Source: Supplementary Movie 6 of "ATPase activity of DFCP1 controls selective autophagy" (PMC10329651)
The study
The authors examine what DFCP1 does in human cell lines. DFCP1 is an endoplasmic reticulum protein that binds the lipid PtdIns3P and is widely used as a marker of omegasomes, the ER sites where autophagosomes are assembled. They use biochemistry, mutants, knockouts and live imaging.

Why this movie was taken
It belongs to the part on autophagy of mitochondria (mitophagy). U2OS cells stably expressing mNeonGreen-tagged wild-type DFCP1 and a SNAP-tagged mitochondrial marker were treated for 18 h with 0.5 mM deferiprone (DFP), an iron chelator used to induce mitophagy, and imaged live. Single panel, a small cropped field. Colours are not stated in the legend; from the frames, green is taken to be DFCP1 and magenta the mitochondrial marker. One frame every 2 s, 111 frames; the printed clock (min:s) runs from 00:00 to 03:40. Scale bar 1 µm.

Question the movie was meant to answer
Where and when does DFCP1 signal appear relative to the mitochondrion, what shape does it take, and how do both signals change over time?

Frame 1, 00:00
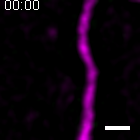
This cell has been starved of iron for 18 h, a stress known from other work to trigger mitophagy without PINK1 and Parkin [PMC3981094]. Iron loss stabilises HIF1α, and deferiprone makes the receptor NIX accumulate on mitochondria [PMC9108618]; the related receptor BNIP3 was dispensable where tested [PMC3981094]. In the standard view, the ULK complex and the lipid kinase VPS34 then act at nearby ER, where VPS34 makes PtdIns3P. DFCP1, which resides on ER and at its contacts with lipid droplets [PMC9881219], gathers on this lipid through its FYVE domains and marks the omegasome, from which the phagophore grows around its cargo. A whole tubule is too long to be enclosed, so a piece usually has to be separated from the network. The movie asks whether DFCP1 gathers at a mitochondrion, and whether it does so before, during or after such a separation.

At the start, the mitochondrion is still one unbranched tubule, roughly 0.4 µm wide and running more than 5 µm across the field. Its marker is uneven along the length, with a slight bend midway, but it has no gap or detached fragment. DFCP1 forms no clear punctum or ring on it, only signal near background, so no omegasome is detectable here yet. Uneven marker alone does not show that fission is coming.

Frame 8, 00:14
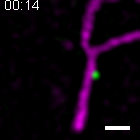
DFCP1 now gathers at one spot on the side of the mitochondrion, the first sign of a possible omegasome here. It is undetectable at 00:02, faint at 00:04 and a bright, compact punctum by 00:14, about 0.4 µm across and therefore too small to show whether it is a ring. This probably reflects local PtdIns3P recruiting DFCP1 on ER touching the tubule, although a preformed punctum drifting into focus could look similar at first. It stays beside the tubule as the mitochondrion flexes and then straightens, suggesting attachment.

The mitochondrion remains continuous beneath DFCP1, so the signal precedes any visible separation at this site. The tubule's lower end moves in and out of the field and was already visible before DFCP1 appeared, so it is not a cut made there.

At 00:14 a branch suddenly meets the tubule about 1 µm from DFCP1. A neighbouring tubule probably moved into the focal plane; contact, fusion and overlap cannot be distinguished.

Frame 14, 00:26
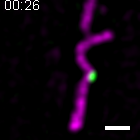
DFCP1 continues to build up at the same spot, which fits a growing omegasome better than a punctum merely passing by. It brightens, lengthens to about 0.5 µm along the mitochondrion and overlaps its edge more, but shows no lumen, so a ring is not resolved. The punctum barely moves while the mitochondrion bends sharply beside it. The branch's free end draws in from beyond the field to about 1 µm from the junction, and the tubule between junction and DFCP1 bows outward. Probably the tubule is being pushed or pulled along its length and buckles against a tether, perhaps an ER contact, at the DFCP1 site.

The mitochondrion stays continuous beside DFCP1. The weak point is the junction, now about 1.6 µm away: the upper tubule's link looks broken at 00:20, rejoined at 00:22 and thin again at 00:24–00:26. Such flicker suggests overlap or loose contact rather than completed fission. The branch now looks continuous with the DFCP1-bearing segment, so the upper tubule may be the separate neighbour.

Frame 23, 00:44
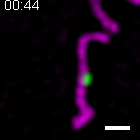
The mitochondrion carrying DFCP1 now stands apart from the upper tubule, but the separation is not at the DFCP1 site. The thin link at the junction is gone by 00:30, leaving a blunt upper end and a clear gap roughly 1.5 µm or more from DFCP1. The upper end then swings across, quickest between 00:40 and 00:44, and finishes close to the branch's free end. Such free movement fits two separate mitochondria, supporting the neighbour idea. Still, real fission here cannot be excluded, because they looked like one tubule at the start; no DFCP1 accumulates at that break.

DFCP1 holds its place on the tubule's side, shifting only about 0.2 µm as the bend beside it straightens and the lower end folds into a hook. This strengthens the case for attachment. The DFCP1 patch is slightly longer, near 0.6 µm, but dimmer by 00:44, so recruitment has probably levelled off, unless focus changed. No lumen is resolved, and the mitochondrion remains unbroken beneath it.

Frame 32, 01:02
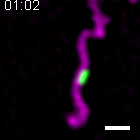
DFCP1 is still being held, and probably still recruited, at the same place on the mitochondrion. The patch is bright again by 00:48, so my suggestion that recruitment had levelled off was premature; the dimming at 00:44 was brief and may have been a focus change. By 01:02 DFCP1 forms a short rod about 0.7 µm long that overlaps the tubule more. It tilts as the tubule beneath it tilts, as expected if the omegasome's ER is attached to the mitochondrial surface. No lumen is resolved, and the tubule remains continuous, with no clear constriction there.

Away from DFCP1, the upper tubule meets the branch's free end by 00:48 and they stay joined. Their contact point shifts, giving a Y-shape at 00:56 and a side stub by 01:02, so sliding overlap remains as plausible as fusion; one shared marker cannot show matrix mixing. The lower end unfolds by 00:56, then hooks again, which probably reflects motor or cytoskeletal forces rather than fission.

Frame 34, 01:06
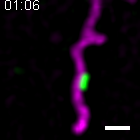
DFCP1 stays with its mitochondrion as the whole segment shifts, which strengthens the case for a physical link between the probable omegasome and the tubule. The rod moves about 0.15 µm toward the hooked end and turns to lie nearly parallel to the tubule, which straightens beside it. At about 0.75 µm it is barely longer than before, so growth over these 4 s is uncertain. It again lies more beside the mitochondrion than over it, so the greater overlap at 01:02 was not lasting engulfment. No lumen or constriction is visible, and the mitochondrion remains continuous there.

The junction, now about 1.2 µm from DFCP1, is remodelled faster: by 01:04 the upper tubule meets the DFCP1-bearing segment nearly in line, leaving a side arm that looks shorter by 01:06. One tubule sliding over another, or a mobile fused three-way junction, would both fit. The hook at the lower end partly opens, probably under continuing cytoskeletal forces.

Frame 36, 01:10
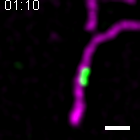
The DFCP1-bearing mitochondrion is probably being pulled along its length, and the omegasome candidate travels with it. Between 01:08 and 01:10 its side arm goes from a stub of about 0.6 µm to a tubule running out of the field, the hook and bends largely straighten, and the lower end and DFCP1 both shift about 0.25–0.3 µm toward the arm. Motor-driven extension is possible at this speed, but the arm may also have re-entered focus or joined another tubule. DFCP1 lengthens by roughly 0.1 µm over these 4 s and its total signal rises by about a fifth, so recruitment probably continues, although a change in tilt could add to it. It becomes slightly curved, with no resolved lumen.

The upper tubule now ends bluntly, with only a faint narrow bridge to the DFCP1-bearing segment. This second parting favours transient contact or overlap over a stable fused junction, although fission there remains possible. It lies about 1.4 µm from the nearest DFCP1; beside DFCP1 the mitochondrion remains continuous, without clear constriction.

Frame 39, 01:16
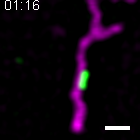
The mitochondrion is now sliding back the other way, as if the pull along it has been released, and the probable omegasome again moves with it. The side arm retracts from beyond the field to about 1.5 µm by 01:12, then more slowly to about 1 µm by 01:16. The lower end moves about 0.3 µm away from the arm and DFCP1 about 0.15 µm the same way. The arm loses more length than the lower end gains, and small kinks appear on both sides of DFCP1, so some of the slack probably goes into buckling, though part of the arm may have left focus.

The upper tubule meets the DFCP1-bearing segment again by 01:12 and broadens into a thick junction. The parting at 01:10 was therefore brief, more like contact or overlap than lasting fission, although refusion is possible.

DFCP1 straightens into a rod about 0.8 µm long, with no convincing growth or lumen. The mitochondrion beside it remains unbroken.

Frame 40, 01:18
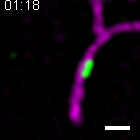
The mitochondrion reverses again and is probably pulled toward its side arm, carrying the omegasome candidate with it. In 2 s the arm lengthens from about 1 µm to beyond the field, the kinks smooth into one arc, and DFCP1 moves about 0.45 µm the same way. The brightest marker patch near the lower end moves about 0.5 µm, staying roughly 1.8 µm from DFCP1, so DFCP1 keeps its place on the tubule itself. This is good evidence for attachment, probably through ER that yields with the mitochondrion. This repeated to-and-fro fits motors pulling against elastic resistance, though part of the arm could have re-entered focus.

The junction, by contrast, is now only about 1 µm from DFCP1, down from 1.5 µm, more than straightening explains. This favours the tubule sliding past the upper one, although a fused junction can also migrate.

DFCP1 remains a rod about 0.8 µm long, with a slight waist. For the first time a very weak strip of DFCP1, under a tenth of the rod's signal, also shows across the tubule on its far flank. It could be the dim side of a tilted ring or cradle spanning the mitochondrion, but no lumen is resolved. The mitochondrion stays unbroken despite the pull.

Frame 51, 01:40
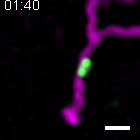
The omegasome candidate now looks less like a rod beside the mitochondrion and more like a tilted ring or cradle spanning it. The weak DFCP1 strip on the far flank recurs from 01:18 and strengthens to about a fifth of the rod's signal by 01:36. The rod then bows into a C open toward the tubule, and the faint arc closes the mitochondrial side around a shallow possible lumen that contains mitochondrial marker. In this study's starved cells, an omegasome likewise appears as a crescent or rod and then as a clear ring. The view is brief: the arc is lost by 01:38 as DFCP1 shifts farther onto the tubule, and by 01:40 it shows two bright lobes. Rotation or a curling rod could therefore still explain part of this.

Under DFCP1 the mitochondrial marker remains continuous, but the tubule develops a low bulge on its outer side by 01:40. This may be the first sign of a side bud entering the ring.

The upper tubule narrows at its contact by 01:26, separates cleanly at 01:28, touches again by 01:30 and rejoins broadly. Meanwhile the arm and DFCP1-bearing segment remain one smooth tubule, strengthening the separate-neighbour reading, although fission and refusion remain possible. The lower end folds again while DFCP1 shifts only slightly.

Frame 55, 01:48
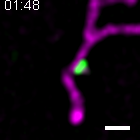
A small piece of mitochondrion is being drawn out sideways through the DFCP1 site. The bulge at 01:40 lengthens into a short stalked bud by 01:44, and by 01:48 its rounded end shows as a nub about 0.3 µm beyond DFCP1, on the side away from the tubule. Mitochondrial marker runs on through the DFCP1 patch, dimming there to about half to two-thirds of the tubule's level. This is what a neck passing through a DFCP1 ring or collar seen edge-on would look like. It argues against a fragment already cut off, although a gap too small to resolve would be blurred over.

The cargo therefore seems to be a side bud rather than the main tubule. DFCP1's two lobes merge into a rod about 0.7 µm long, so the lumen is no longer seen. A weak extension of DFCP1 also reaches over the nub, perhaps early phagophore or omegasome membrane around it.

The adjoining mitochondrion bows about 0.5 µm away while DFCP1 shifts only about 0.2 µm, perhaps because the omegasome's ER holds it back. The tubule dims at the new kink but looks continuous. The upper junction stays joined, even as the upper tubule buckles at 01:42.

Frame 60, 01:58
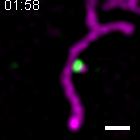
The side piece is now clearly a mitochondrial bud held by the probable omegasome. It persists at every time point and turns with DFCP1, always on the side away from the tubule, with its rounded end about 0.25–0.3 µm beyond DFCP1. Between bud and tubule the mitochondrial marker never drops to background: it continues through the DFCP1 patch at roughly 0.55–0.65 of the tubule's level, so a thin neck most likely still joins them. DFCP1 shortens from about 0.7 to 0.55 µm and becomes an oval around this neck. In starved cells omegasomes constrict after reaching full size, as the phagophore extrudes from them [PMC10761139], and a collar starting to tighten would fit that; rotation toward the viewer could look similar. DFCP1 also extends weakly over the bud at most time points, possibly forming membrane on the cargo.

The parent tubule regains a smooth outline and even marker beside DFCP1, so the dimming at the 01:48 kink was not fission. Its arm retracts into view from 01:52 to 01:54 and its lower end moves about 0.3 µm away from the arm, while DFCP1 shifts only about 0.1 µm. Since the kink unfolds, this need not mean DFCP1 slid along the tubule. The upper junction stays joined.

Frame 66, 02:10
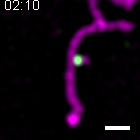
The mitochondrial bud is becoming more exposed beyond the probable omegasome, while DFCP1 contracts into a compact spot at its neck. DFCP1 shrinks from about 0.55 to 0.5 µm in its long axis, and the bud now projects about 0.35–0.4 µm beyond it. The two turn together until the bud stands nearly perpendicular to the tubule, so they are probably physically linked. Mitochondrial marker still runs through DFCP1 without a gap, at about 0.55–0.75 of the tubule's level, as expected of a neck inside a DFCP1 collar. A cut fragment pressed against the parent within the blur remains possible but is less likely. DFCP1 also covers the bud itself weakly to 02:08 and almost not at 02:10; the parent tubule shows none, so this may be DFCP1 on membrane growing around the cargo. The shrinkage could be tightening, partial loss of DFCP1 or rotation.

The parent tubule stays continuous as it smooths into an arc. The upper junction shifts about 0.3 µm along it, away from DFCP1, and brightens where the tubules meet, which favours sliding overlap without excluding fusion. The lower end rounds up at a kink, probably folding again.

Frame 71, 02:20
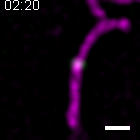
The probable omegasome has most likely swung over or under the parent tubule and partly left focus, taking the mitochondrial bud with it. DFCP1 fades sharply by 02:12 and almost vanishes by 02:14, leaving faint signal on both flanks, yet part of it returns at the same site by 02:20. A loss and recovery this fast fits rotation out of focus better than disassembly and renewed recruitment, although the tubule itself stays sharp and true partial loss remains possible.

The bud shrinks to a faint stub at 02:12 and is no longer distinct from 02:14. Instead the tubule carries an extra-bright mitochondrial spot at the DFCP1 site, as expected if the bud now lies over or under it; a bud drawn back into the tubule would look similar. The tubule also shifts about 0.25 µm toward DFCP1, helping to superimpose them. So part of the apparent tightening at 02:10 may have been the start of this rotation.

The parent mitochondrion remains continuous, its arm shortening slightly, so neither delivery of the bud nor its separation is shown.

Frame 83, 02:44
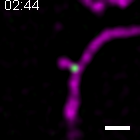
The mitochondrial bud has swung right across its parent and now stands on the opposite side, with the omegasome candidate as a compact spot at its neck. DFCP1 is weak again from 02:22 to 02:26, then the bud re-emerges on the parent's other flank by 02:28 and DFCP1 is bright by 02:30. They reappear together, which supports a swing over or under the tubule on a flexible neck and makes reabsorption of the bud unlikely.

The bud then pivots about DFCP1, from pointing toward the lower end at 02:36 to toward the arm side by 02:44, so it is tethered there. It reaches about 0.5 µm beyond DFCP1, longer than at 02:10, through outgrowth or because it lies flatter in focus. DFCP1 is only about 0.35 µm across, about the size of the smallest spot that can be resolved, so the earlier contraction is probably largely real. Mitochondrial marker still passes through it at roughly 0.55–0.85 of the tubule's level, without a gap. A narrow neck inside a tightened DFCP1 collar fits best, although a cut end held within the blur would look alike, so scission remains unproven. The weak DFCP1 seen earlier over the bud is no longer detectable.

The parent tubule stays continuous. The upper tubule parts, touches and parts again, leaving it smooth, as expected of a neighbour.

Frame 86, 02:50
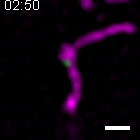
The neck of the mitochondrial bud thins and the bud then folds back against its parent, with the DFCP1 site acting as the hinge. At 02:46, as the bud swings toward the arm, the marker joining it to the parent falls to about 0.4 of the tubule's level, the weakest link so far, and DFCP1 sits exactly there. This could be a tightened neck or a cut whose ends lie too close to resolve. By 02:48 the bud overlaps the parent, and by 02:50 it lies alongside it as one broad, bright mass, so the neck can no longer be judged. Its base stays next to DFCP1, so the link is flexible.

DFCP1 dims over these 6 s, most between 02:44 and 02:48, and slips to the outer edge, at the base of the bud. This may be early loss of DFCP1 from the omegasome, but similar dimming reversed at 02:20 and 02:28, so rotation out of focus is as likely.

The parent mitochondrion stays continuous. Its arm tip draws back into view by 02:48, its lower end moves about 0.3 µm toward DFCP1, and it bends sharply near the hinge, which fits compression and buckling. The upper tubule stays apart.

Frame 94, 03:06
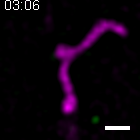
DFCP1 is leaving the hinge, or has at least dropped out of focus there, while the mitochondrial piece stays behind. DFCP1 persists weakly at the base of the piece to 02:58 and is near background from 03:00. In the longer fading from 02:14 the piece was lost from view too; now it stays sharp, so real loss of DFCP1 is more likely, though 6 s is no longer than that dip, which reversed.

The piece unfolds into a stub that, by 03:04, merges broadly with the tubule, with no neck or gap. Because it still overlaps the parent, this does not tell an uncut bud from a cut piece lying against it, or from refusion. No release is seen.

A separate mitochondrial fragment about 0.6 µm long enters view by 02:54 with a weak second DFCP1 punctum already on it. By 02:56 both have advanced more than 1 µm, with DFCP1 just ahead of the fragment's tip, and at 02:58 they overlap again. The fragment then moves about 1.5 µm in 2 s, a motor-like speed, leaving DFCP1 behind by 03:00. This looks like a short shared ride or contact, not lasting capture. The hinge signal and second DFCP1 coexist from 02:54, so the hinge signal did not simply move there.

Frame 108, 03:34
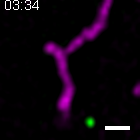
The mitochondrial piece has probably been cut from its parent, and this first shows after DFCP1 has left. DFCP1 lingers barely above background beside the piece at 03:10 and is undetectable from 03:16, while the piece stays sharp. This outlasts the earlier dips, so real loss is now likely, as expected when an omegasome disassembles. The piece is joined by a short neck at 03:16, then at 03:18 is a separate round body about 0.5 µm across, with marker falling to background over a gap of roughly 0.4 µm.

A clean gap only 2 s after a visible neck suggests either that the neck has just broken or that an earlier cut was hidden while the piece overlapped its parent. The separation is not yet lasting in view: the gap holds at 03:20, a thin bridge shows at 03:22, and the piece lies broadly against the tubule from 03:24, so an unresolved thread, a tether or refusion remains possible. By 03:34 it lines up with the lower segment, while the arm, extended beyond the field, meets them at a thin junction. Enclosure is not shown.

The second DFCP1 punctum brightens steadily without mitochondrial marker, perhaps a cargo-independent omegasome growing or entering focus.

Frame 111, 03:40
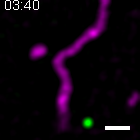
The mitochondrial piece is now free of its parent, so scission is very likely complete. It parts again by 03:36 and stays apart to 03:40 as an oval about 0.65 µm long, 0.5–0.6 µm from the tubule, drifting and turning on its own. The lower segment and arm form one smooth tubule by 03:36, so their thin junction at 03:34 was not a break. The contact from 03:22 to 03:34 was therefore probably touching, overlap or tethering, although brief refusion or a thread too thin to resolve cannot be ruled out.

DFCP1 is undetectable on the free piece. At this site DFCP1 arrived before any separation, stayed almost 3 min while the piece was drawn out through it, contracted at the neck, and was lost before release became visible. An omegasome that collared the neck, then disassembled, would fit. The cut itself probably came after 02:44, when marker still bridged the neck, and may have come as early as 02:46, hidden afterwards by overlap. Without a phagophore marker, enclosure remains unproven, as does any causal role for DFCP1.

The second DFCP1 punctum stays compact and bright, without mitochondrial marker.

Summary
Iron-starved cells mark mitochondria for mitophagy. In the standard view, PtdIns3P made on nearby ER recruits DFCP1 to an omegasome, where a phagophore grows around a piece of mitochondrion small enough to enclose.

Here DFCP1 gathers beside an intact mitochondrial tubule from 00:04 and grows into a rod about 0.8 µm long by 01:16. It travels with the tubule through repeated pulling and buckling, so the two are probably physically linked, perhaps through ER. From 01:18 a weak DFCP1 arc spans the tubule to its far flank, and at 01:36 rod and arc briefly outline a ring. The tubule then bulges at this site by 01:40, and by 01:48 a side bud extends through DFCP1. DFCP1 contracts around the bud's neck, from about 0.7 to 0.35 µm, between 01:48 and 02:44. Meanwhile bud and DFCP1 swing across the parent to its opposite side (02:12–02:30). The neck is thinnest at 02:46 as DFCP1 fades; DFCP1 is undetectable there from 03:16. The piece first parts visibly at 03:18, touches the tubule again from 03:22, and is free from 03:36 to 03:40, while the parent stays continuous. An upper tubule repeatedly meets and leaves the parent without DFCP1, probably as a neighbour.

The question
The movie answers this largely. Where and when are clear: DFCP1 appears on the tubule's side before any visible separation (00:04–00:14), stays at the neck of an emerging bud (01:44–02:44), and is lost before visible release (03:16–03:18). Its shape runs from punctum to rod (01:06), to a probable tilted ring or cradle (01:18–01:36), to a compact collar-like spot (02:44). The lumen is shallow and brief, but the neck running through DFCP1 afterwards supports threading through a ring. The mitochondrial signal goes from one tubule to a tubule with a bud, then to a parent plus a free piece.

The moment of scission is unclear. Marker still bridges the neck at 02:44; from 02:48 overlap hides it until the gap at 03:18. One event without a phagophore marker or a DFCP1-deficient comparison cannot show enclosure or that DFCP1 causes the cut.

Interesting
First, the piece emerges sideways through the DFCP1 structure and the parent stays unbroken, which suggests bud-like extraction rather than division across the tubule. I am fairly confident, because a neck is visible under DFCP1. In another mitophagy event from this study a mitochondrial piece also extends from a DFCP1 ring that shrinks at its base. Fast volumetric super-resolution imaging with separate matrix and outer-membrane markers, with and without DRP1, would test it.

Second, DFCP1 contracts at the neck and fades before the piece is visibly free. In other work, DFCP1's ATPase activity is needed for timely omegasome constriction, and loss of DFCP1 impairs mitophagy [PMC10761139]; whether constriction also cuts the mitochondrion is not shown here. Release may follow omegasome disassembly, or a finished phagophore may hold an already cut piece. Weak DFCP1 over the bud (01:48–02:08) may be phagophore membrane, but I am unsure. Imaging a PtdIns3P probe, LC3 or ATG2 and DRP1 together, photobleaching matrix marker in the piece to detect a remaining connection, and ATPase-mutant DFCP1 would help.

Third, a second DFCP1 punctum arrives with a moving fragment (02:54), is left behind by 03:00, then brightens without mitochondrial marker. It could be a cargo-independent omegasome, a failed capture or a lipid droplet. I am unsure which; WIPI2, LC3 and lipid-droplet markers would distinguish them.

